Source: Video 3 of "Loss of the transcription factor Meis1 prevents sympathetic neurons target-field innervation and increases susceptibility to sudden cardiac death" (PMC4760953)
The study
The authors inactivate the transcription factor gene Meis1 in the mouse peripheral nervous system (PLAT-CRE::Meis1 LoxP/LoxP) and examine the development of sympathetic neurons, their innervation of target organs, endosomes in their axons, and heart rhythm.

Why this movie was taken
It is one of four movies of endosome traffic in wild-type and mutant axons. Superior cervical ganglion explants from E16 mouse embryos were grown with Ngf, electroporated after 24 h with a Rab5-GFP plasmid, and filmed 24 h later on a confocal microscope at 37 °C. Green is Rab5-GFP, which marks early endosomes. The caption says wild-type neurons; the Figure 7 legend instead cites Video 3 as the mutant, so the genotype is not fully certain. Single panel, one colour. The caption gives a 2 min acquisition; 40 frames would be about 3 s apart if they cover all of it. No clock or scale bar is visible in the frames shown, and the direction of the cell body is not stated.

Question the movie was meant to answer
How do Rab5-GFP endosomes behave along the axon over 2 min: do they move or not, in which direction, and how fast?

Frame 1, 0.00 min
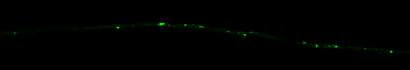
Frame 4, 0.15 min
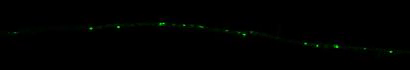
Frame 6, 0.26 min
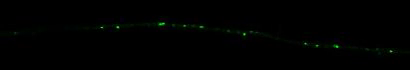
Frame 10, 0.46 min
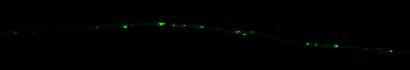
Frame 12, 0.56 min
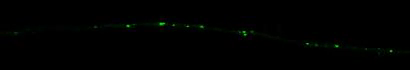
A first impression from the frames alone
Two parked endosomes set off in turn when a moving endosome reaches or nears them. Seen: one Rab5-positive endosome stays parked through frames 1-8. The runner reaches it in frames 8-9, and by frame 10 its site is empty and one brighter spot lies farther on. A much fainter endosome, almost stationary in the close-up from frame 1, lies ahead. It stays until the merged spot closes in (frames 10-12), then moves clearly ahead at frames 12-13. Inference: an arriving endosome may mobilise a parked one by sharing motors after tethering or fusion, by pushing it, or by displacing a tether. The notes treat the first event as possible fusion and do not connect it with the second departure. Counterexamples lower confidence: the mid-axon endosome and the touching pair are not set moving by later arrivals. Two events could be chance.

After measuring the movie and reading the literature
Parked endosome leaves as another runs into it
In one mouse nerve fibre, a moving early endosome reaches a parked one and a single spot moves on from there, but in three other contacts the parked endosome stayed, and a faint endosome ahead that also shifts forward wanders back by itself, so it is untested whether contact sets parked endosomes moving.

Whether contact sets parked endosomes moving is not tested by this movie. Of four firm contacts between a moving and a parked Rab5-GFP endosome, one was followed by departure: three in this axon, one in Video 1. The description itself holds.

An endosome stands at x=117-118 for eight frames. A second comes from the left, is a separate spot 5 px away in frame 8, and overlaps it in frame 9. In frame 10 the parking place is empty and one spot lies 7 px farther on. It creeps at about 1 px per frame, where the runner had made about 5. It is brighter than either partner for two frames, though below their sum, but isolated spots show as large a rise in 4.5% of windows. The simplest reading is that the two joined or were carried together, at about 55%. One colour, 3 s steps and compression cannot separate fusion, tethering, or loss of one spot from focus.

The second departure is weaker. A faint spot near x=131-133 is barely above the axon background before frame 10, though visible by eye. It steps to 141 in frame 13 and 147 in frame 15, while the bright spot was still 5 px behind. It then returns to 141 by frames 17-19 with nothing pushing it, as an oscillating endosome would. When the bright spot lands on 140 in frame 20, a faint spot is next seen at 150-154. That repeat speaks against my reading of independence, and I keep it at only about 60%.

I ran a small shuffle test by hand. For the firm contacts of this axon, one departure in three is not surprising (0.13 expected, P=0.13). With the faint leader it is three in five (P=0.002), but those hits share the same endosomes and were chosen after seeing them. Seven of eight other hand-scored departures here had no visitor. Video 1's runner crosses a parked spot at x=287 that stays. Videos 2 and 4 gave no scorable contact.

The paper scores pausing, oscillating and moving endosomes; nothing found in its text, Figure 6, Figure 7 or Figure 6-figure supplement 2 describes contacts. Figure 7B seems to show Videos 1 and 2. Collisions of early endosomes and fusion of stationary with moving axonal mitochondria are known. What is left is one possible pick-up of a parked endosome, not a rule.

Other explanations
1. Coincidence of the first departure with the arrival (about 15%). Eight hand-scored departures in 529 parked-frames (0.015 per frame; 7 of the 8 with no visitor), the automated rate being 0.014 (4 in 277); P=0.13 for 1 of 3. Against: same frame and direction, one onward spot.
2. One spot moves on while the other is lost from focus or fades (about 20%). For: the moving spot itself fades about fourfold in frames 13-18 and returns; brightness not decisive. Against: that fade took about 5 frames, the site emptied in one.
3. Contact mobilises parked endosomes by motor sharing, pushing or freeing a tether (about 15% for the parked one, about 20% for the faint one). For: timing, and the 3-of-5 count. Against: 3 of 4 firm contacts moved nothing.
4. The leading faint spot is a fragment budding from the bright one (about 10%). For: bridged in frame 12, 908+433 against 1,392 before. Against: a faint spot was there beforehand, and the bright one recovers to 1,288 in frame 13.
5. Compression artefact: excluded for the first event (spots move over many blocks), possible contributor to the faint spot before frame 10.

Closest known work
Nearest: PMC4705540 (opened, passages): in Drosophila axons stationary and moving mitochondria regularly fuse and split (27 of 35 events between a stationary and a moving one). Same geometry; different organelle, and departures after contact not found in the passages read. PMC10397212 (opened, passages): collisions, kiss-and-run and fusions of APPL1/EEA1 endosomes by lattice light-sheet; same contact, but the readout is maturation. PMC9359993 (opened, passages): Rab5 vesicles kiss-and-run with sorting endosomes in C. elegans; departure of a parked partner not found. PMC6385319 (opened, passages): axonal Rab5 endosomes range from stationary to processive, and the fusion tether EEA1 is absent from axons (against simple EEA1-driven fusion here). PMC2724476 (opened, passages): in neurons more Rab5-driven fusion goes with slower endosomes, in line with the slowing after contact. PMC3167862 (opened, passages): GFP-Rab5 endosomes switch probabilistically between runs and rests, the null model. Left as new: one possible pick-up of a parked Rab5 endosome in a sympathetic axon. The search covers titles and abstracts of open papers only.

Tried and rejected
Automatic tracking with arrival and departure counts in four movies: missed the frame-9 contact, so only its departure rate was kept. Hand-scored shuffle test: 1 of 3, P=0.13; with the faint leader 3 of 5, P=0.002, not independent and chosen after the fact. Additive-brightness test of joining: suggestive, spoilt by focus and compression. Two-spot fits after contact: second component broad, no resolved pair. Drift and repeated frames: none seen. Speeds in micrometres not given, because the pixel size of this movie is not stated. Frame 40 arrival at x=222 not scored, since the movie ends there.

